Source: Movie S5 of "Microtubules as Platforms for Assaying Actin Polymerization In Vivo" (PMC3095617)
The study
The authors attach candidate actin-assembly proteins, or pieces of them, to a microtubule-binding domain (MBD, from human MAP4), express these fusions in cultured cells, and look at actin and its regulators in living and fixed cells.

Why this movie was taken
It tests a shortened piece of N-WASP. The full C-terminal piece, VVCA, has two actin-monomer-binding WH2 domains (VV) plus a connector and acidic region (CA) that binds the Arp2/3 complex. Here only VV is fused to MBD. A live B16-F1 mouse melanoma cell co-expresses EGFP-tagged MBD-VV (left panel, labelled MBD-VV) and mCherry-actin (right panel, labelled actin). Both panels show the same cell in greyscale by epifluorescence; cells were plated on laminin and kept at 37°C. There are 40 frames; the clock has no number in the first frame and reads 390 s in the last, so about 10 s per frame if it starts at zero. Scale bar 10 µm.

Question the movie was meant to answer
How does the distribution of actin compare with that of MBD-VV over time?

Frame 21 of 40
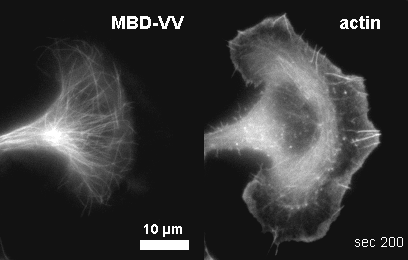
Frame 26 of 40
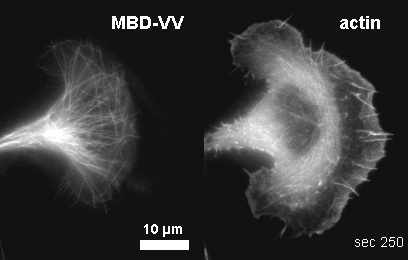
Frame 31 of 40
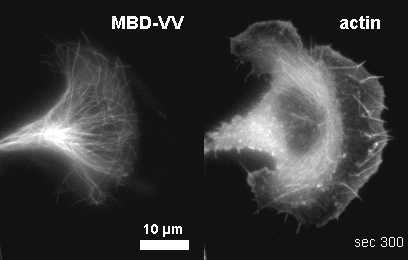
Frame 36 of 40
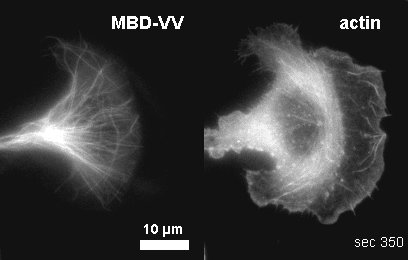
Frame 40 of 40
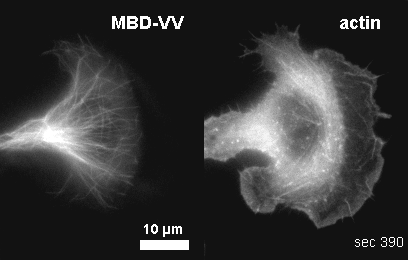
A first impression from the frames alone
The cell changes state at both ends around 310 to 350 s. Seen: the tail narrows and carries blebs while the front expands up to about 300 s. From about 310 to 350 s the tail spreads into lobed sheets, the upper lobe loses its smooth rim and becomes spiky, the frontal microspikes lie over as curved bundles, and the front stalls and then partly retracts. Later the lower lobe's rear-facing flank spreads. Inference: a shared change in membrane tension, contractility or available actin could couple front and rear in opposite directions. The focus shift at 310 s complicates the onset, but the edges keep moving after it.

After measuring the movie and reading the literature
Front stalls while the cell's tail spreads again
In one crawling mouse melanoma cell the front stalls and partly pulls back while the narrow tail spreads into sheets; the regions begin to change one after another from about 180 s and change pace again at roughly 310 to 340 s, but whether anything links the two ends is untested.

What cannot be tested comes first: no tension, myosin, adhesion, Rac/Rho or free-actin signal was recorded, the tail leaves the crop, and this is one event in one cell. The cause therefore remains open.

The movements are real in four of four regions. The tail narrows until about 260 s, carrying spikes and a few rounded bumps, then becomes rimmed sheets; its width near the left border goes from 39.5 to 14.3 to 41.7 pixels. The upper lobe shrinks from 205 to 117 square micrometres and turns spiky. The front reaches about 495 square micrometres at 330 s and falls to 467, while the lower lobe's rear-facing flank regrows.

Timing has two stages. Before the focus step at 310 s, slopes already change at about 180 s (lower lobe), 200 (upper lobe), 215 (tail) and 275 (front). A later fit allowing a level jump at that step finds second breaks at 310-340 s in four of four regions at two thresholds, and three of four at a third. That supports the reader's late window, against my first reading, but a common single break fits worse than separate ones. The focus step coincides with the late stage and may sharpen it.

Front-rim actin dims from about 240 s. Bundles in the lower fan swing from -14 to -44 degrees between frames 28 and 31 and reach -74 at the end, although similar angles to -44 occurred earlier.

Coupling is not established. After the step, front and lower-lobe rates correlate at -0.95 but only -0.43 detrended, over eight rates. Visible area is nearly constant at one threshold but fragments at others. In Movie S11, one of four movies opened, a rear region grows while part of the front collapses, but the rates do not oppose each other: -0.02 raw, +0.43 detrended. By eye, S6 and S9 keep a front while processes thin; S3 cannot test it.

Figure S2 shows the tail continuing to a branched process and a neighbouring cell outside the crop, so a local contact event is possible. Figure S10 counts colocalisation only. The text searched does not discuss these changes.

The simplest inference is turnover of competing lamellipodia, the nearest opened account being PMC3914813; tension-mediated competition is known in neutrophils and bundle merging in fibroblasts. Only this cell's particular order is new. Uncropped, autofocused movies with reporters would be the test.

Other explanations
Not mutually exclusive.

1. Shared limit (tension, contractility, available actin), about 25% as main cause. FOR: late breaks at 310-340 s; visible area 1,019-1,033 µm2 from 170 to 310 s and 1,002 at 390 s at threshold 34. AGAINST: -0.95 drops to -0.43 detrended (8 rates), front-tail -0.53 to -0.30; upper-front -0.70/-0.73 remains but these sectors share a boundary; a common single break fits worse; S11 rates give no anticorrelation; the tail is cropped, and total area jumps at thresholds 38 and 44 when contours fragment.

2. Contact or tether event at the tail, about 15% as contributor. FOR: Figure S2 shows the tail running on to a branched process, a long fibre and a bright neighbouring cell. AGAINST: not followed in time; does not directly explain the lower flank.

3. Focus or display step alone, under 5% for the movements, but it may sharpen the late stage.

4. MBD-VV effect, under 5%, untested; S11 carries a different construct, but no untransfected control exists.

5. Light damage, under 10%, untested; new tail rims argue against general collapse.

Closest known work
NEAREST OPENED: PMC3914813 (passages), Formation of Transient Lamellipodia: lamellipodia appear and retract in all directions and a stabilised one can take the lead; cites B16 cells switching between protrusion and retraction, and edge-parallel bundles formed in retraction. Same: the local behaviours. Different: a model, not this cell. Left as new: only this cell's order of events, tail narrowing and then sheets with a clustered second stage, in n=1.

PMC4900667 (passages): tension limits actin assembly and lets fronts compete, in neutrophils; tension was not measured here.

PMC7380942 (passages): Rho/Rac waves link front and rear; tail retraction rather than spreading.

PMC7296148 (passages): actin bundles drift, collide and merge; fibroblasts.

Not opened: PMC13279283 (abstract, a check, long-range Rac-Rho activation), PMC2910478 (abstract), Koestler 2008.

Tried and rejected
One single shared onset at 310-350 s: worse than separate breaks, though a clustered second stage survives. My first statement that this window was not confirmed: withdrawn after a check, because the a check fit was restricted to early breaks. Constant visible area as proof: rejected for crop, halo and threshold. The -0.95 correlation as proof: mostly trend. S11 correlation -0.29: contour failures; re-measured. Microspike angle in my first report (-48 at frame 31) corrected to -44. Low-threshold tail edges: halo, replaced by local thresholds. A check focus scores (text-dominated) and frame differences (8-bit wrap): invalid, replaced in a check.

